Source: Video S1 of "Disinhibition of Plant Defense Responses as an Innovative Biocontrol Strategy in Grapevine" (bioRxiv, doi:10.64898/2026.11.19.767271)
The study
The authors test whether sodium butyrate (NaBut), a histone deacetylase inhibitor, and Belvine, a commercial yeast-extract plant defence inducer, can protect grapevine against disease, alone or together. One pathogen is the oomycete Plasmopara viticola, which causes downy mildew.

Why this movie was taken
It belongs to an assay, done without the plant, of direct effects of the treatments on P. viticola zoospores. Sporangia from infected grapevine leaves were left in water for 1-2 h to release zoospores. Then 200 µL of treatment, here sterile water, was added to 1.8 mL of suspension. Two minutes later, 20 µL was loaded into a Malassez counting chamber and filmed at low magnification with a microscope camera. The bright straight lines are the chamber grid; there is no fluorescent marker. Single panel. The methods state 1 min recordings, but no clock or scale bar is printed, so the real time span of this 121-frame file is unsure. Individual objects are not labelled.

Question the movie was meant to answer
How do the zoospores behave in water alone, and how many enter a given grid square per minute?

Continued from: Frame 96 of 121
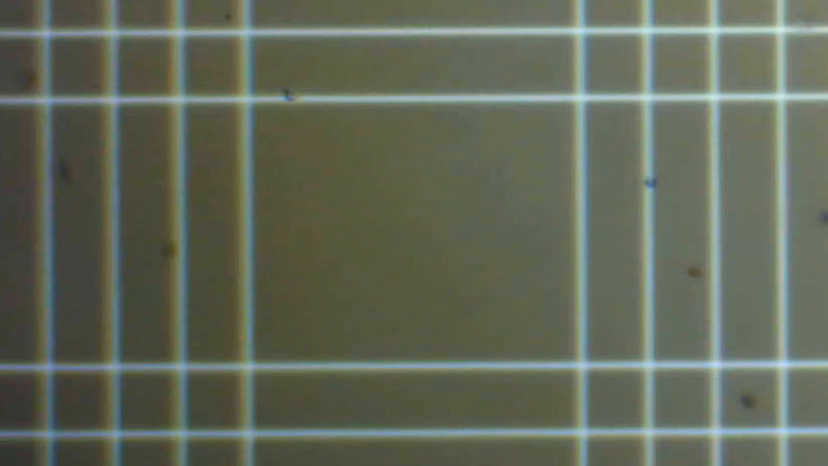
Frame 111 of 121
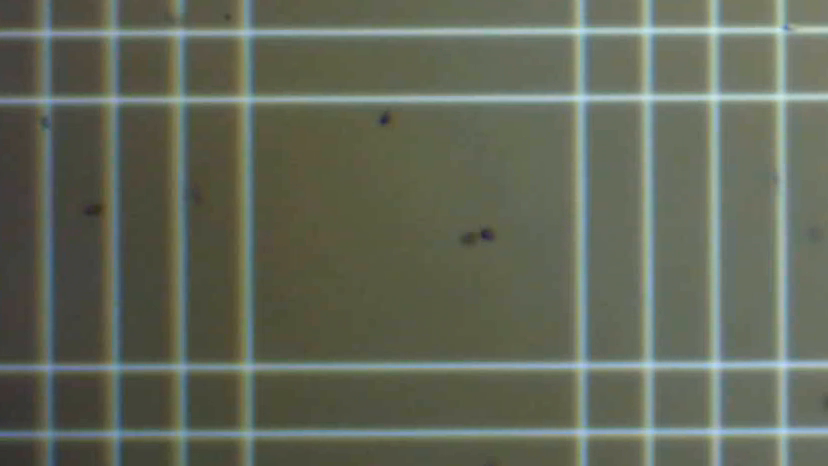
The zoospores refill the central rectangle purely by swimming, taking it from empty to three cells. The zoospore on the top border completes its entry and swims almost straight for about 180 µm at 12 µm per frame (standard Malassez spacing). A second comes in across the right border and a third crosses the top, both on their own headings. The second is the former resident that left on this side and reversed in the right strips, so entries count visits, not separate individuals.

The first two meet nearly head-on and are already past each other, neither slowing nor deflecting. One is sharp and the other blurred, so they probably passed at different depths. The returning cell speeds up from about 8 to 11 µm per frame while blurring, regaining the pace it had before it reversed. Its slowness was therefore not a fixed weakness in thrust; a changing tilt, a helical path or slow recovery from the turn is likelier.

In the left strips, the recovered cell holds about 12 µm per frame around a gentle arc that skirts the rectangle. A fainter one slows, turns upward and resumes, again favouring reorientation over encystment.

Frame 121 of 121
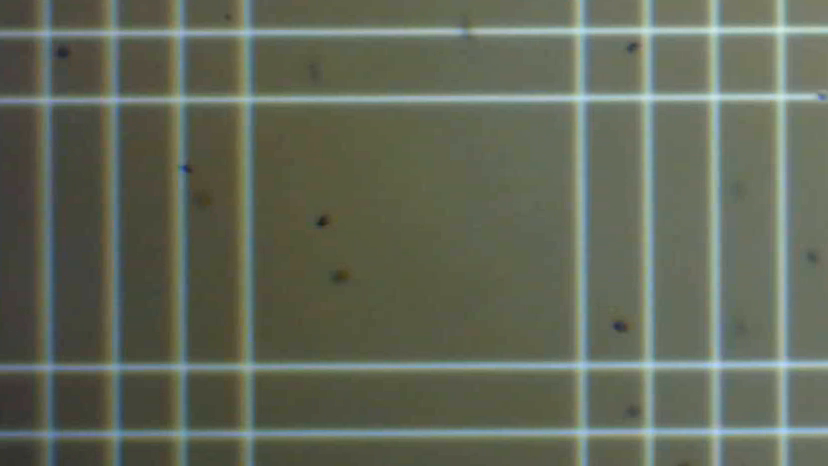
The zoospores end the water control still swimming vigorously. With standard Malassez spacing, most cells I can follow cover 9-13 µm per frame, and none settles or rounds up as an encysting cell would. The two that met nearly head-on continue apart on their original headings, so they neither stuck nor rebounded. The sharp one exits across the right border, while its partner swims on to the left and stays blurred, which supports their having passed at different depths.

The zoospore from the top bends gradually leftward and ends about 45 µm from that partner. Their similar headings arise from different approaches, so chance is likelier than a shared cue. A faint zoospore clips the upper left corner, entering through the left border and leaving through the top within a few frames: a real but easily missed entry. Two cells remain inside, and two more approach from the left, the blurred one slowing to about 6-7 µm per frame.

Water alone therefore sustains motility throughout this clip, the baseline against which NaBut or Belvine effects can be judged.

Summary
Plasmopara viticola zoospores are wall-less cells that swim with two flagella. On a leaf, this stage is known to carry the pathogen through water to stomata, where it encysts and germinates. In plain water, the zoospores here swam from frame 1 to frame 121, mostly at 9-13 µm per frame (assuming standard Malassez spacing), on independent, straight or gently curved paths with a small sideways weave. A small speck stayed fixed, so neither bulk flow nor Brownian drift explains the movement.

Traffic through the central rectangle was constant but irregular. Several cells occupied it around frames 15-23, all of them had been replaced by frame 38, it was empty at frames 78 and 93-95, and it held three cells at 111 and two at 121. A few zoospores stalled (frames 11-13, 18-22, 59-67 and 80-82, among others) and then swam off, often on a new or reversed heading. I saw no convincing encystment, clumping or decline in motility. Real times are unknown because the frame interval is uncertain.

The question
The movie answers the behavioural half clearly: zoospores in water alone stay motile, undirected and separate throughout (compare frames 1, 15, 44 and 121).

It answers the rate only partly. I count about 17 entries into the central rectangle, including three grazing or corner-clipping visits and two returns by cells that had left it (frames 15-17 and 103). If the file spans one minute, that is roughly 17 per minute, with swimming near 20 µm/s. If the cells swim at about 100 µm/s, close to the 114 µm/s run speed of Phytophthora infestans (PMC11554144), the clip lasts only about 13 s and the rate approaches 80 per minute. The weave favours the short clip: if it is one body turn every 5-7 frames, at the 1.8 turns per second known in P. parasitica (PMC9068220), the clip lasts roughly 10-14 s. That borrows a number from another species. This movie alone says nothing about treatment effects.

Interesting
1. Zoospores halt, take a new heading and swim on (left border, frames 9-17; left strips, 58-68; right strips, 18-24 and 79-83). This resembles the run-and-tumble swimming of Phytophthora, in which speed drops during each turn and the front flagellum changes its beat (PMC11554144, PMC9068220). I am confident of the reversals, but the flagella are unseen and some shorter slowings could be travel in depth. High-speed, high-magnification 3D tracking would test the mechanism.

2. Zoospores differ in forward speed, and helix width is part of the reason. One sharp cell advanced at about 8 µm per frame from frame 38 to 63 while others made about 11; it weaved some 5 µm to either side every 7 frames, against 1-2 µm in most straight swimmers. The helix accounts for under half of the deficit, and a trailing speck may add drag. Confidence is moderate. Longer 3D tracks and age-matched release would separate these options from weak thrust or low reserves.

3. Zoospores repeatedly pass close together without sticking or visible deflection (frames 15-23, 31-36 and 107-114). Under these conditions they probably lack strong mutual attraction, unlike the auto-aggregation known in some Phytophthora species (PMC7409359). Confidence is low to moderate, because the suspension is sparse and cells may lie at different depths. A density series in thin chambers, scored for clustering and pairwise turning, would test it.

